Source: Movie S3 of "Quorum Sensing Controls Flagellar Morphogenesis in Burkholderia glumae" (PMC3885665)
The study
The authors grow a rice-pathogenic bacterium, wild type and mutants defective in quorum sensing (cell-density signalling), at 28°C and 37°C, and compare flagellar gene expression, flagellar number and placement, and the movement of individual cells.

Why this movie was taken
It is the wild-type (strain BGR1) recording at 37°C, one of a set of 12 movies covering wild type, two quorum-sensing mutants, and one mutant given the signal molecule C8-HSL. Cells were grown for 20 h on 0.3% soft agar assay plates, sampled, and observed in LB broth. The caption does not say which region of the plate this sample came from. Single panel, phase contrast, 40× objective, CCD camera; no fluorescent marker or dye is mentioned. The methods say each clip runs 30 s in total; no clock or scale bar is visible in the frames supplied, and the frame interval is not stated. Many frames in the file are repeats (447 frames, about 260 distinct).

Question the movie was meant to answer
Do individual wild-type cells move at 37°C, and if so, what kind of movement do they show?

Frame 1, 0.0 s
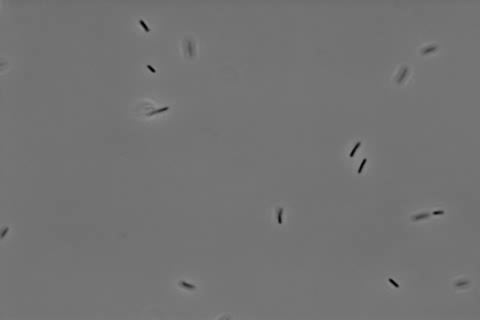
These are single cells of Burkholderia glumae, a rod-shaped rice pathogen, suspended in LB after 20 h on soft agar at 37°C. In work on this species, cells at high density accumulate C8-HSL, which binds the receptor TofR; this leads through the regulator QsmR to the flhDC genes and so to flagellar assembly. Each flagellum is a helical filament turned by a rotary motor in the cell envelope, powered by ion flow into the cell. Filaments pushing together can drive a run, whereas uncoordinated ones may only turn or jiggle the body. The test here is whether wild-type cells, with signalling intact, swim at 37°C, and how.

The cells are sparse and mostly separate, so each can move without neighbours pushing it. They occupy different depths: some rods are crisp and others blurred, and one near the middle is sharp at one end only, so it is probably tilted. Rod lengths differ, partly through tilt and probably through stage in the division cycle. Two rods lying nearly end to end could be recent sisters or a chance meeting, since one is more blurred. Flagella are too thin to see by phase contrast, and one frame cannot separate swimming from drift, Brownian jitter or attachment to the glass.

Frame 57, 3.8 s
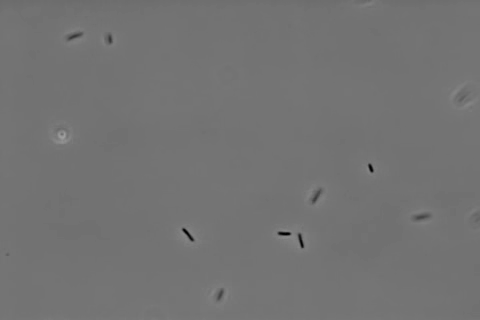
Many wild-type cells are moving at 37°C, and at least some are probably swimming, because their paths diverge in a way that one current cannot explain. A tiny non-cell speck glides steadily leftward, so the broth is probably drifting and leftward travel alone is weak evidence. The mid-field rod, for example, swings from upright to oblique within about 0.6 s and then moves left. A rod near the lower edge, however, appears to head right and upward against that drift, while cells right of centre descend.

The blurred rod of the end-to-end pair stays put, probably stuck to the glass. Its partner moves away, fades into a defocused ring and returns sharp by about 3.2 s, so the two were not joined. Such travel through depth fits flagellar thrust in three dimensions, with bodies turning as they go. Brownian motion should mostly jitter and rotate rods this size, not carry them several body lengths in seconds. Sustained runs and brief tumbles are not yet distinguishable.

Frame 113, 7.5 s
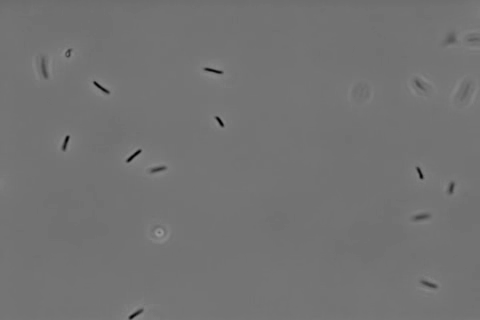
Several wild-type cells are now clearly swimming at 37°C, and some sustain runs. From about 4.4 s, one rod enters from the top in blur, sharpens, and travels diagonally down and left to mid-left, pointing along its path and covering roughly three body lengths every 0.6 s. Its filaments are probably pushing together as a bundle or tuft. Others go right, against the inferred drift. One of these sweeps from the upper left through a smooth bend, its body turning with the path; unequal thrust or drag from a nearby glass surface could cause this.

Another rod at upper left gives a likely reversal. It runs down and right for about five body lengths, then from about 7.0 s heads back up and left, its slant changing by less than about 20° in the whole manoeuvre. Reversed flagellar rotation, with the former rear pole now leading, would do this; an end-over-end flip would have to finish between images about 0.12 s apart.

The attached rod on the right holds its position, so the stage is not moving. A defocused cell above it creeps left much more slowly, as drift or weak propulsion would allow. The ring at left becomes a rod almost in place, so such rings are probably cells tipped end-on and out of focus, rather than simply defocused.

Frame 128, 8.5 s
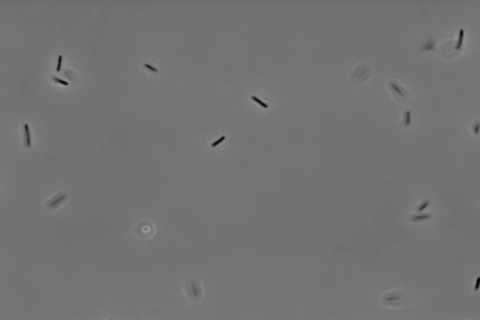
Wild-type cells at 37°C are clearly swimming under their own power: neighbours now travel in opposite directions along their own long axes, which no shared current could produce. At mid-left, one of two nearly parallel rods runs down and left, blurring as it leaves focus, while the other runs up and right and sharpens. A second pair above also separates, one rod running up and left, the other down and right, at about three to five body lengths per second. The leftward swimmers cover somewhat more ground, as slight leftward drift would predict.

Other cells mainly reorient. The lower-right rod swings through several orientations and foreshortens while shifting only about two body lengths, probably because its flagella are not pushing together. Above the attached rod, another cell turns almost in place for about 0.5 s, then runs down and left until it reaches that rod. This looks like a turn followed by a run, though whether motors reversed, paused or lost coordination stays hidden. At upper left, the rod that turned back at 7.0 s keeps running up and left, about two and a half lengths more, and crosses a climbing swimmer without obvious deflection, perhaps at different depths.

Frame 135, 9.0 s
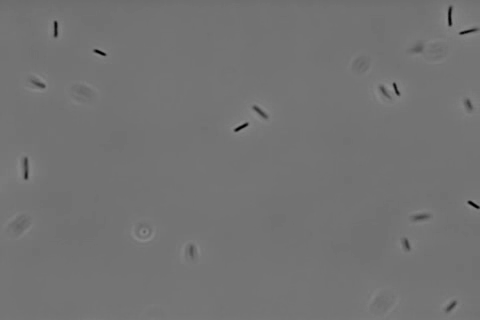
Swimming wild-type cells keep their own headings through this half-second, so each is probably powered by its own flagella rather than carried by flow. At upper left, one upright rod climbs about two body lengths while the longer rod below it descends about one and a half. The fastest nearby swimmer runs up and left, covering three to four lengths. All three stay nearly aligned with their paths, as steady thrust would produce. The two upright cells also rock slightly as they travel, and the longer one looks curved, then straight; this probably reflects the body counter-rotating against its flagella, though sampling is too sparse to show a roll.

Near mid-field, one rod swims up and right while its neighbour shifts less than a body length, mostly sideways, and blurs. At right, a swimmer crosses the attached rod and changes its slant without dislodging it. The ring-shaped cell barely moves, so it may be held near glass, or the drift is uneven. No clear reversal appears.

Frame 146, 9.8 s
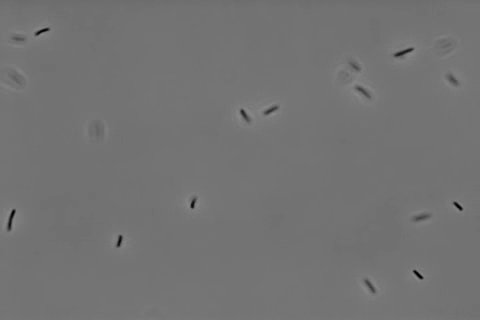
Wild-type cells now show two behaviours side by side: straight runs and turning with little progress, probably depending on whether their flagella push together. The former ring-shaped cell goes from end-on to a short rod, end-on again, lengthwise, then upright within 0.8 s, while moving only about two body lengths, mostly leftward with the inferred drift. Brownian rotation would rarely turn a rod this size so far so fast, so uncoordinated flagella are probably spinning it; my suggestion that glass held it now looks wrong.

At upper left, the climbing rod stops gaining height and swings toward horizontal, mostly after the fast swimmer passes just below. The turn may be spontaneous, or the passing cell's contact or flow may have caused it. That swimmer keeps its heading for about five lengths, while a lower-right rod runs down and right against the drift. The mid-field pair meet or overlap, then separate, so any contact did not bind them.

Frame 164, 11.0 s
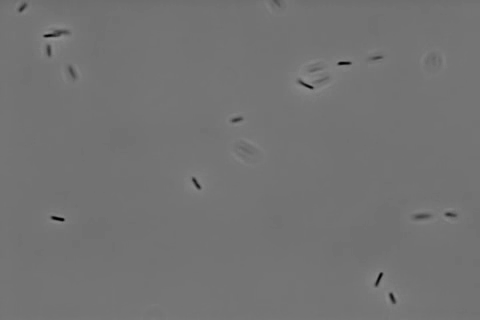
Wild-type cells still split into runners and turners. One rod runs down and left from near the upper-right group to mid-field, sharpening as it covers about eight body lengths in 1.2 s; a neighbour swims up and right, and they pass with no visible deflection. Another swimmer from the right bends onto a level path at similar speed, probably through uneven thrust. The trio of cells now clustered there arrived by separate paths and at different depths, so they are probably not aggregated.

The rods at centre, far right and lower right instead swing through large angles within 0.2 s steps, with little net travel. The latter two briefly turn end-on. Uncoordinated flagella probably drive this, though a flagellum caught on glass could also let a body pivot.

The left-hand rod of the earlier mid-field pair slides left, pauses, then runs down and right along its axis. The slide was partly sideways, so this looks more like drift followed by restored thrust than a proven reversal.

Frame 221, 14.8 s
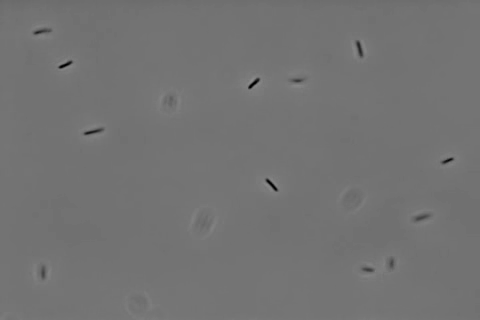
Individual wild-type cells at 37°C now switch from turning to running, so the runners and turners of earlier notes are probably not fixed types. The trio disperses, confirming that its cells were not aggregated. Its sharp rod appears to move up and left, swings through a large angle with little travel, then runs down and left out of focus. At lower right, one of the two turning rods leaves along its long axis, up and left, while the other keeps reorienting nearby. Both runners cover more ground with each successive 0.6 s, reaching about three body lengths, as if thrust built up while flagella came together, though tilt through depth could exaggerate this.

Another trio cell sustains a leftward run of about twelve body lengths, while its blurred companion slows and turns upright. Drift alone is unlikely to explain that run, because a slow rod nearby slides left at under one length per 0.6 s and the attached rod stays put. Motor reversals remain unresolved.

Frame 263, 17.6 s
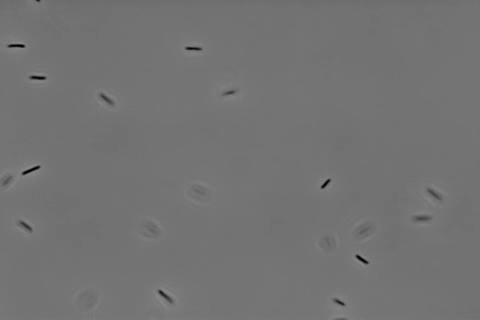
Wild-type cells at 37°C again swim singly on steady headings. Near the upper left, three blurred swimmers converge and appear to overlap at about 16.0 s, then separate, one right, one up and left, one down and left. They keep their courses, so any contact was weak, or they passed at slightly different depths.

The rightward cell covers about eight body lengths in 2.8 s, while a leftward runner covers about thirteen. That leftward runner starts this interval as a turner moving little faster than the drift, and picks up speed for about a second, reaching roughly six lengths per second through the broth. A slow rod that shows little sign of propulsion slides left about four.

The rod at left shows that one individual can run, stop and run again. The trio cell on the long leftward run stops near 14.8 s, swings steeply with little travel until about 16.7 s, then speeds up down and left. Its flagella probably lost and regained joint thrust; a swimmer passing close by may have helped, or coincided. The attached rod also changes slant as a swimmer passes, as before, consistent with a loose hold on the glass.

At the upper-right edge, a long, slightly bent rod advances about a length into view, stalls near 16.0 s and backs out along its axis against the drift, a likely reversal.

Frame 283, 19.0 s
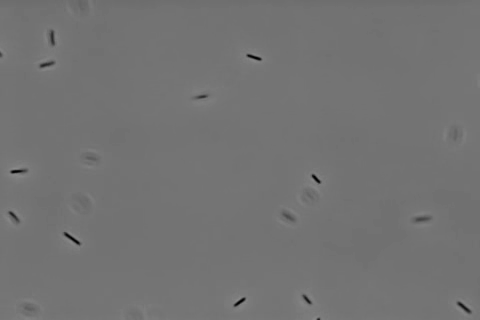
One wild-type cell at 37°C now gives another possible reversal. Near the upper left, a rod running left stalls at 17.8–18.1 s, blurring at one end and changing slant slightly, then gains speed right and slightly up, back roughly along its approach and against the inferred drift. Its flagella may have reversed so that the former rear end leads. A quick flip end over end could look the same, because nothing marks the two poles, but it would have to finish between images about 0.12 s apart, each of which shows the rod near level.

Most other swimmers hold steady thrust. A rod runs up and left along its long axis for about five to six body lengths, as does another at lower left, while a third crosses the first near 17.8 s and continues down and left for about eight, sharpening as it goes. Another climbs and bends smoothly from up-left toward upright, so gradual steering occurs during a run, but at about 18.8 s it stalls, still nearly upright. By contrast, the right-of-centre rod and the left-edge rod swing through large angles with little travel, again suggesting uncoordinated flagella.

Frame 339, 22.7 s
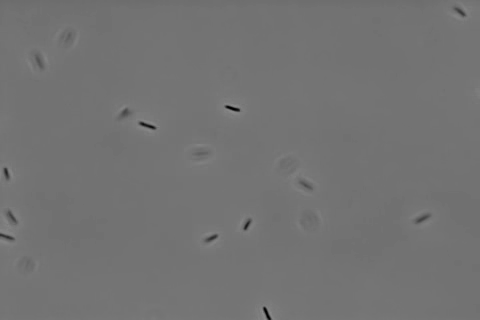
Wild-type cells at 37°C sustain long runs, and some back up along their own axis. One long rod swims up and left from the lower right for about twenty body lengths, its path gradually levelling as its body turns with it. The rod that appeared to reverse earlier keeps going right for about eleven. A blurred cell that shows little propulsion slides left about four, so allowing for that drift gives the two runners similar swimming speeds.

Three cells behave as if their flagella reversed. The upright rod that stalled at upper left descends about four lengths from 19.0 s, its axis still steep, so the lower pole now leads. Right of centre, a rod ends a long rightward and downward run at about 22.0 s and returns up and left about two and a half lengths, its slant nearly constant. A blurred leftward runner left of mid-field stalls at 21.5–22.1 s, then returns right about three lengths. A flip in the 0.12 s between images is not excluded, but would have to happen three times without one sideways view.

The upright rod also shows a run-to-turn switch: after about 20.0 s it slows and swings past horizontal, probably as thrust becomes uncoordinated. A left-edge rod stays in place against the drift while its slant changes, as a loosely attached cell would.

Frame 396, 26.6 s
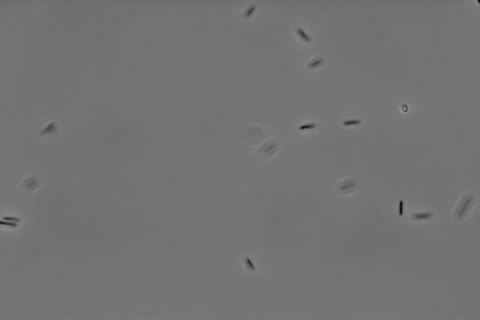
Wild-type cells at 37°C again pass from turning to running. Near the centre, a rightward swimmer tips end-on by about 23.7 s, slides left at drift speed until about 24.8 s, then lies lengthwise and runs right again, faster with each 0.6 s. Its flagella probably regained joint thrust, although an end-on cell swimming through depth would also seem only to drift. A ring-like cell below drifts left and becomes a short, steep rod, but keeps to a slow drift, so coming out of an end-on tilt does not by itself start a run.

The rod that backed up at 22.0 s turns sharply near 23.6 s and runs down along a steepened axis. It then curves smoothly through level to head up and right, passing over the ring-like cell at about 25.0 s, so one cell combines backing up, a sharp turn and steady steering.

At upper right, one cell keeps changing orientation but moves little faster than the unpropelled, blurred cell at left, so turning alone yields little travel. Nearby, another swims about ten lengths downward.

The attached right-hand rod levels by 26.0 s with no visible swimmer within about three lengths, so passing cells are not needed to turn it. At the left edge, a long rod backs up beside a loosely held cell; adhesion is unproven.

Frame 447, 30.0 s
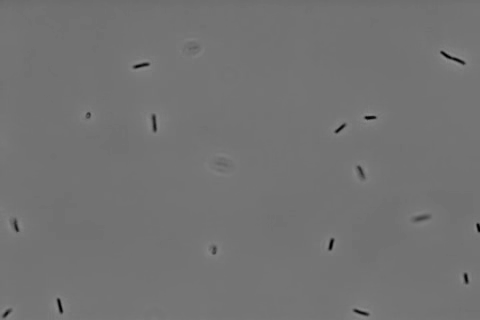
Wild-type cells at 37°C remain motile to the end, and one gives another likely reversal. Left of centre, a rod runs left about four lengths by 28.9 s, then returns right about one and a half while fading from focus, lying nearly level from 27.9 s onward. It covers about three lengths per second leftward and about two on the return; if the usual drift applies at its depth, the return is the faster leg through the broth. Reversed flagellar rotation could give two legs of unequal speed. A flip between images remains possible.

Three cells at right sustain straight or gently curving runs, one going right against the drift for about nine lengths. The upper-right turner instead tips from end-on to upright to level while shifting only about two lengths left, so reorientation still brings little progress.

A kinked cell entering at upper right is probably two unseparated daughters: its halves rock together between steep and shallow, ending shallower, and the bend changes from image to image, as a rolling or flexing body would. It moves at about drift speed, so any flagella it has give little net thrust, perhaps because its halves do not push together.

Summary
Wild-type *B. glumae* cells at 37°C swim singly, and flagella too thin to see here probably drive them. In earlier work, C8-HSL signalling through TofR and QsmR switches on flhDC and flagellar assembly; this movie shows only the resulting movement. By 8.5 s, neighbours travel in opposite directions along their long axes, so no shared current carries them, although the broth drifts left at about one and a third body lengths per second. The right-hand rod holds its place from 0 to 30 s, probably stuck to glass, so the stage is steady.

Swimmers run straight or along gentle curves, one for about twenty body lengths by 22.7 s. Other cells swing through large angles with little progress (9.0–11.0 s), probably because their flagella do not push together. Individuals switch from turning to running (11.0–15.6, 16.7 and 24.8 s). One cell runs, stops near 14.8 s and runs again from 16.7 s, and another goes from running to turning after 20.0 s, so these are probably states rather than fixed types. Likely or possible reversals appear near 7, 16, 18, 19, 22 (two cells) and 29 s. Motility shows no obvious decline.

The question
Yes: many individual wild-type cells move actively at 37°C, and the movement is swimming in three dimensions. The movie answers the first half clearly. Opposed swimmers around 8.5 s, runs against the drift and the fixed attached rod together exclude drift, stage movement and Brownian motion as the main cause. In the companion 37°C recordings of the tofI and qsmR mutants, most cells shift by well under a body length per second, which shows how little passive motion achieves. The kind of movement is answered only partly. Runs, curves, backing up along the body axis and turns with little travel are visible (7.0–11.0, 19.0–22.7 and 26.6–30.0 s). Images about 0.12 s apart make reversal likelier than an end-over-end flip when the slant stays constant, but tumbles cannot be told from other turns. This movie alone cannot show flagellar number, dependence on quorum sensing or any effect of temperature; those need the companion movies and flagellar imaging.

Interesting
First, turning cells reorient widely, then run, sometimes gaining speed for a second or more (about 15 and 25 s). Flagella may take time to push together. I am confident of the switch but unsure of its cause, since tilt could mimic acceleration. Fluorescently labelled filaments, filmed fast with three-dimensional tracking, would test it.

Second, several rods return roughly along their approach with little change of slant (clearest near 7 and 22 s), and at least two legs differ in speed (7 and 29 s). Motors may reverse so that the rear end leads. Another soil bacterium, *Pseudomonas putida*, reverses sharply, sometimes with a change of speed, as its polar tuft alternates between pushing and pulling (PMC5711944). Confidence is moderate because the poles look alike and drift may vary with depth. Marking one pole and filming at 100 or more frames per second would separate reversals from flips.

Third, the kinked cell entering late, probably two unseparated daughters, moves at about drift speed. Opposed or incomplete flagella could cancel thrust before separation. Confidence is low, from one cell, which may simply lack working flagella. Tracking many dividing cells with stained flagella and membranes, before and after separation, would test it.

